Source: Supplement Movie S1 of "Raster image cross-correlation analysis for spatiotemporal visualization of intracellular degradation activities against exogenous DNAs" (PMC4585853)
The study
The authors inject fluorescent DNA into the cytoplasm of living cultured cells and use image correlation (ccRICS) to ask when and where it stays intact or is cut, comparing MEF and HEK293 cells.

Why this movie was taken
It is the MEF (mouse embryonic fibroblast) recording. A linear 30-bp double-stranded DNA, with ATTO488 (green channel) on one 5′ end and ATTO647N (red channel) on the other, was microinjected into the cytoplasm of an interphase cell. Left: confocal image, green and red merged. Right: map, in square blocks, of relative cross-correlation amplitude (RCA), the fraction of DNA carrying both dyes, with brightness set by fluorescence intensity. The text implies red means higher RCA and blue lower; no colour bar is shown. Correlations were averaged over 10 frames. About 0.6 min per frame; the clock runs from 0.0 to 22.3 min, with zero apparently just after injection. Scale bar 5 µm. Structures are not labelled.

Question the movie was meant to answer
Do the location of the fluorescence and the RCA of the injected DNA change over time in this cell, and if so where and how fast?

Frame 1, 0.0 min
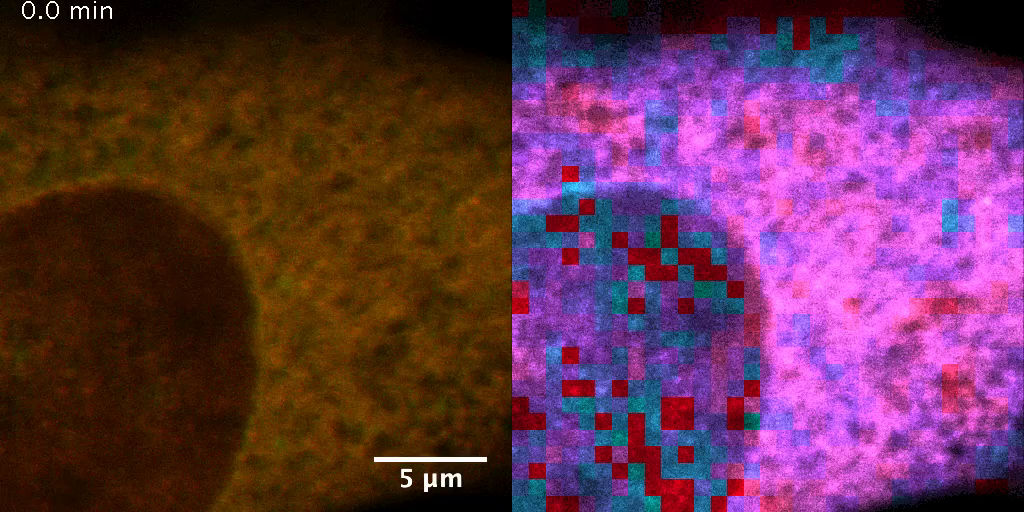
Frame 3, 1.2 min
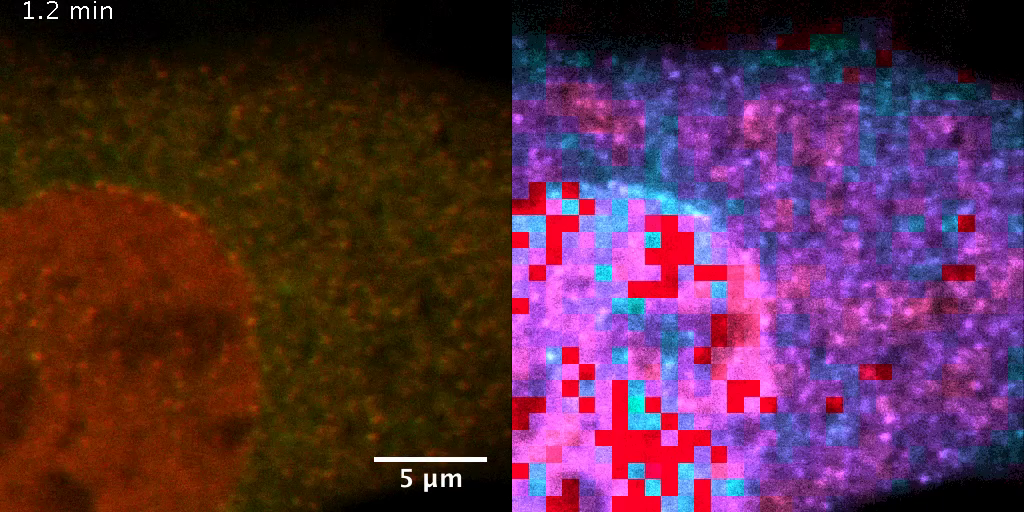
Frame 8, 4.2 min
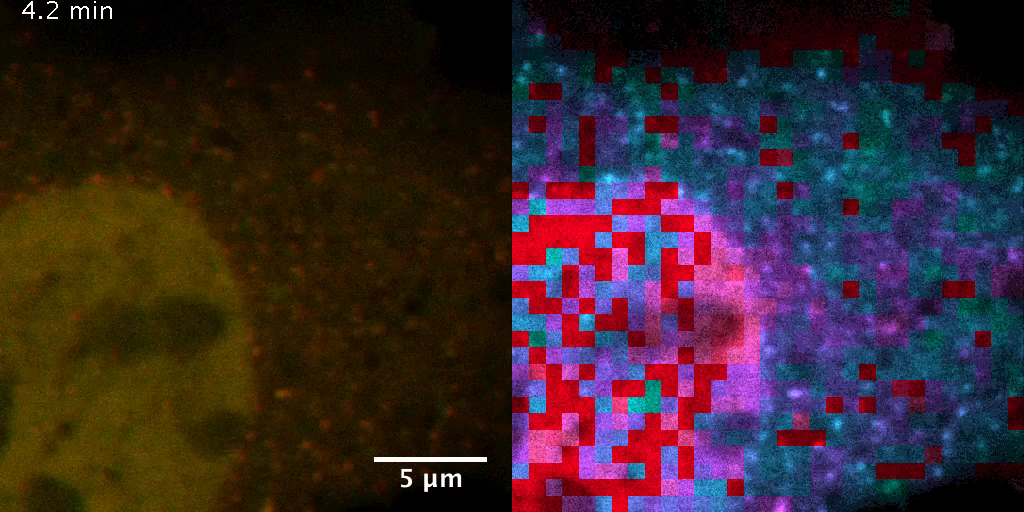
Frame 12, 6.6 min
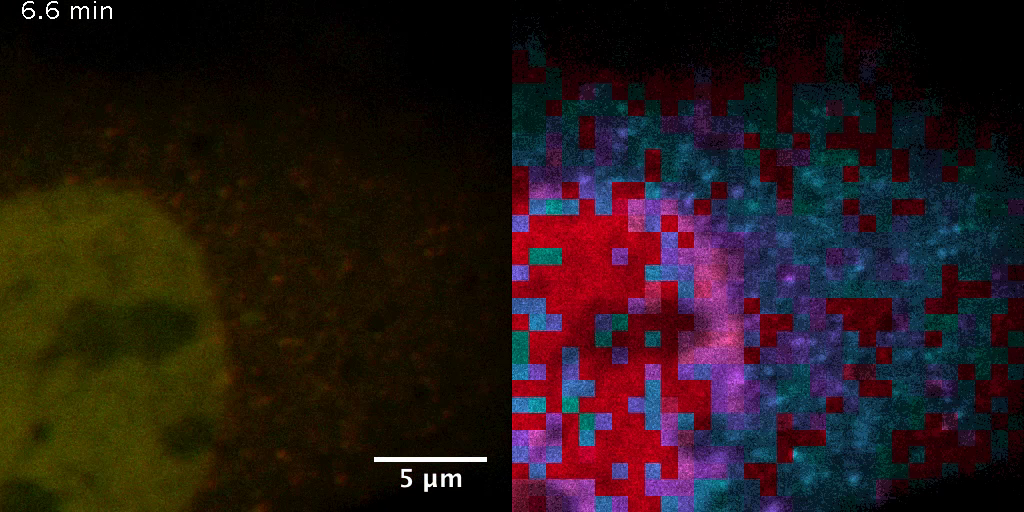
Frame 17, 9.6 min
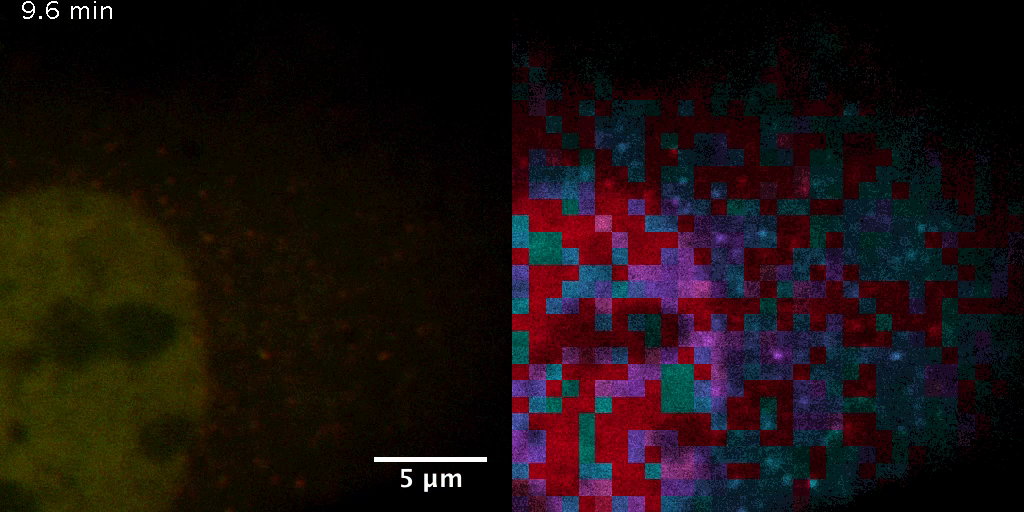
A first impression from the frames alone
An arc of low RCA lines the upper nuclear border in the first minutes, while the border facing the wide cytoplasm does not show it. Seen: the upper nuclear rim reads low in the map at 0.6 to 1.2 min, when most cytosol still reads intermediate to high, and the same arc is brightened by ATTO647N-leaning material. The side border instead reads high. Established: TREX1 is anchored to the endoplasmic reticulum, which is continuous with the nuclear envelope. Inference: the arc could mark DNA cut at, or fragments caught by, one stretch of envelope. It could equally be ATTO647N dye bound to membrane, which lowers the cross-correlated fraction without any cutting there.

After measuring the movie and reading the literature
Low intact-DNA arc at nuclear edge, cause unresolved
In one fibroblast, the upper nuclear border reads low for DNA still carrying both dyes at about 0.6-2.4 minutes after injection while the side border does not, but whether DNA is cut or held there or the map misreads a fast-changing border cannot be told from this movie.

What could not be tested comes first: there is one fibroblast movie, no raw photon stack, no uncuttable DNA, no dye swap and no envelope or nuclease marker. Cause is therefore untested, and every statement below concerns one MEF cell.

Seen. The map estimates how much green-labelled DNA still carries its red partner. At 0.6, 1.2 and 1.8 min the upper nuclear rim reads 0.39, 0.34 and 0.28, the side rim 0.65-0.69, and cytosol well above the nucleus 0.60-0.66. Patches of the same shape elsewhere in the cytosol are as low in at most 1.5% of positions in frames 2-5, but in 6% in frame 1 and 14% in frame 6. The arc is thus distinct in 4 of the 6 frames named, after which the cytosol falls to match it. Clipping, block registration and local brightness do not remove it. The rim is not a red-dye rim: both dyes peak there about 1.3-fold in frame 2.

Inferred. The rim windows are 1.4 um wide and pool ten images while red signal pours into the nucleus, so an analysis effect is my leading guess, at about 40%. The evidence is divided. When windows touching the nucleus are dropped, the near cytosol is not significantly lower than further out (0.57 v 0.64, 0.47 v 0.60), but only 6-11 windows remain and the envelope itself is discarded. Simple blending of nucleus and cytosol does not suffice: the top rim lies below both neighbours in 9 of 18 sector-frames, the side in 0 of 12, and the rim follows the nucleoplasm only weakly (rho 0.21). A crude edge simulation also failed to make a low arc. I therefore withdrew an earlier verdict of plain artefact.

The rim follows the cytosol next to it better (rho 0.69), and that cytosol is itself low at 1.2-1.8 min, so a wider early pocket above the nucleus is a serious rival (about 30%). Holding of DNA at the envelope (15%) and local cutting (10%) remain possible.

The HEK293 cell has no low rim (0 of 1), but it loses little DNA and admits little to the nucleus, so it decides nothing.

The paper's text, Figs 2, 4, 5 and S1-S5 do not report the rim; its maps skip this interval. The nearest known result is TREX1 on the outer nuclear membrane, which would not explain one-sidedness.

Verdict: a measurable, transient map feature in one cell, not found described in the searches made, with modest interest until masked reanalysis of raw stacks in several fibroblasts.

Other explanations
Broader early low-RCA pocket in cytosol over the nucleus (about 30%). For: rim RCA follows the cytosol just outside (rho 0.69), and the top cytosol 22-60 px out is itself low in frames 3-4 (0.43, 0.42); ROIs clear of the nucleus trend low (0.47 v 0.60 in frame 3). Against: that trend is not significant (p=0.19), and the rim is lower still than the adjacent cytosol.

DNA or fragments held at the envelope, which changes brightness-weighted amplitudes (about 15%, including red dye alone stuck to membrane). For: both dyes peak at the top rim in frame 2. Against: the side also peaks (1.15) without low RCA; detrending is meant to remove immobile signal; green rises with red, so red-only binding is unlikely. RCA is N_gr/N_g, so free red alone should not lower it.

Local cutting, for example by TREX1 (about 10%). For: TREX1 is on the outer nuclear membrane facing the cytosol. Against: no marker or perturbation, one cell, nothing predicts one-sidedness.

Chance low patch (about 5%). For: the map has other low patches, and the nearest same-shaped minima are 0.42, 0.37 and 0.34 in frames 2-4. Against: the arc is in the lowest 0-1.5% for four frames, though these share data through averaging.

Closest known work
PMC4895045 (opened at matching passages), nearest mechanism: TREX1 sits in the outer nuclear membrane and ER, nuclease domain towards the cytosol, and is argued to degrade ssDNA leaking from the nucleus. Same place; no injected duplex, live integrity map or one-sided arc.
PMC4585853 (source, opened), nearest data: same cell and map; cytosol-wide RCA fall; rim not discussed.
PMC4482072 (opened at matching passages): FRET integrity maps, with partly degraded siRNA in perinuclear structures about an hour after release. Same perinuclear theme; different nucleic acid, delivery, time and form.
PMC4564760 (opened at matching passages): RICS of lipofected DNA, mobility differing near the nucleus; no integrity measure.
PMC3995676 (search result only): FRET of microinjected duplex.
Left as new: only the description, in one MEF cell, of a transient one-sided low-RCA arc.

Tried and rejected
- My first-draft verdict "artefact by simple ROI mixing": withdrawn as a full explanation after a check.
- Colour clipping: hue shifts in saturated pixels, but the arc remains with unsaturated pixels.
- Display stretch of blocks: true ROI centres give the same low rim in frames 2-4.
- Local intensity, colour ratio and puncta: top rim still 0.21-0.24 below a cytosolic fit in frames 2-4.
- Scan-direction edge effect: not reproduced by simulation or the HEK cell. The simulation was never shown to reproduce any edge artefact, so this is a weak negative.
- Failed fits at the rim: 2 of 106 rim-top block-frames off scale.
- Red-dye-only rim: green peaks too.
- Segmentation failed on the side in frames 5-6; outlines were interpolated, so side values there are less sure.

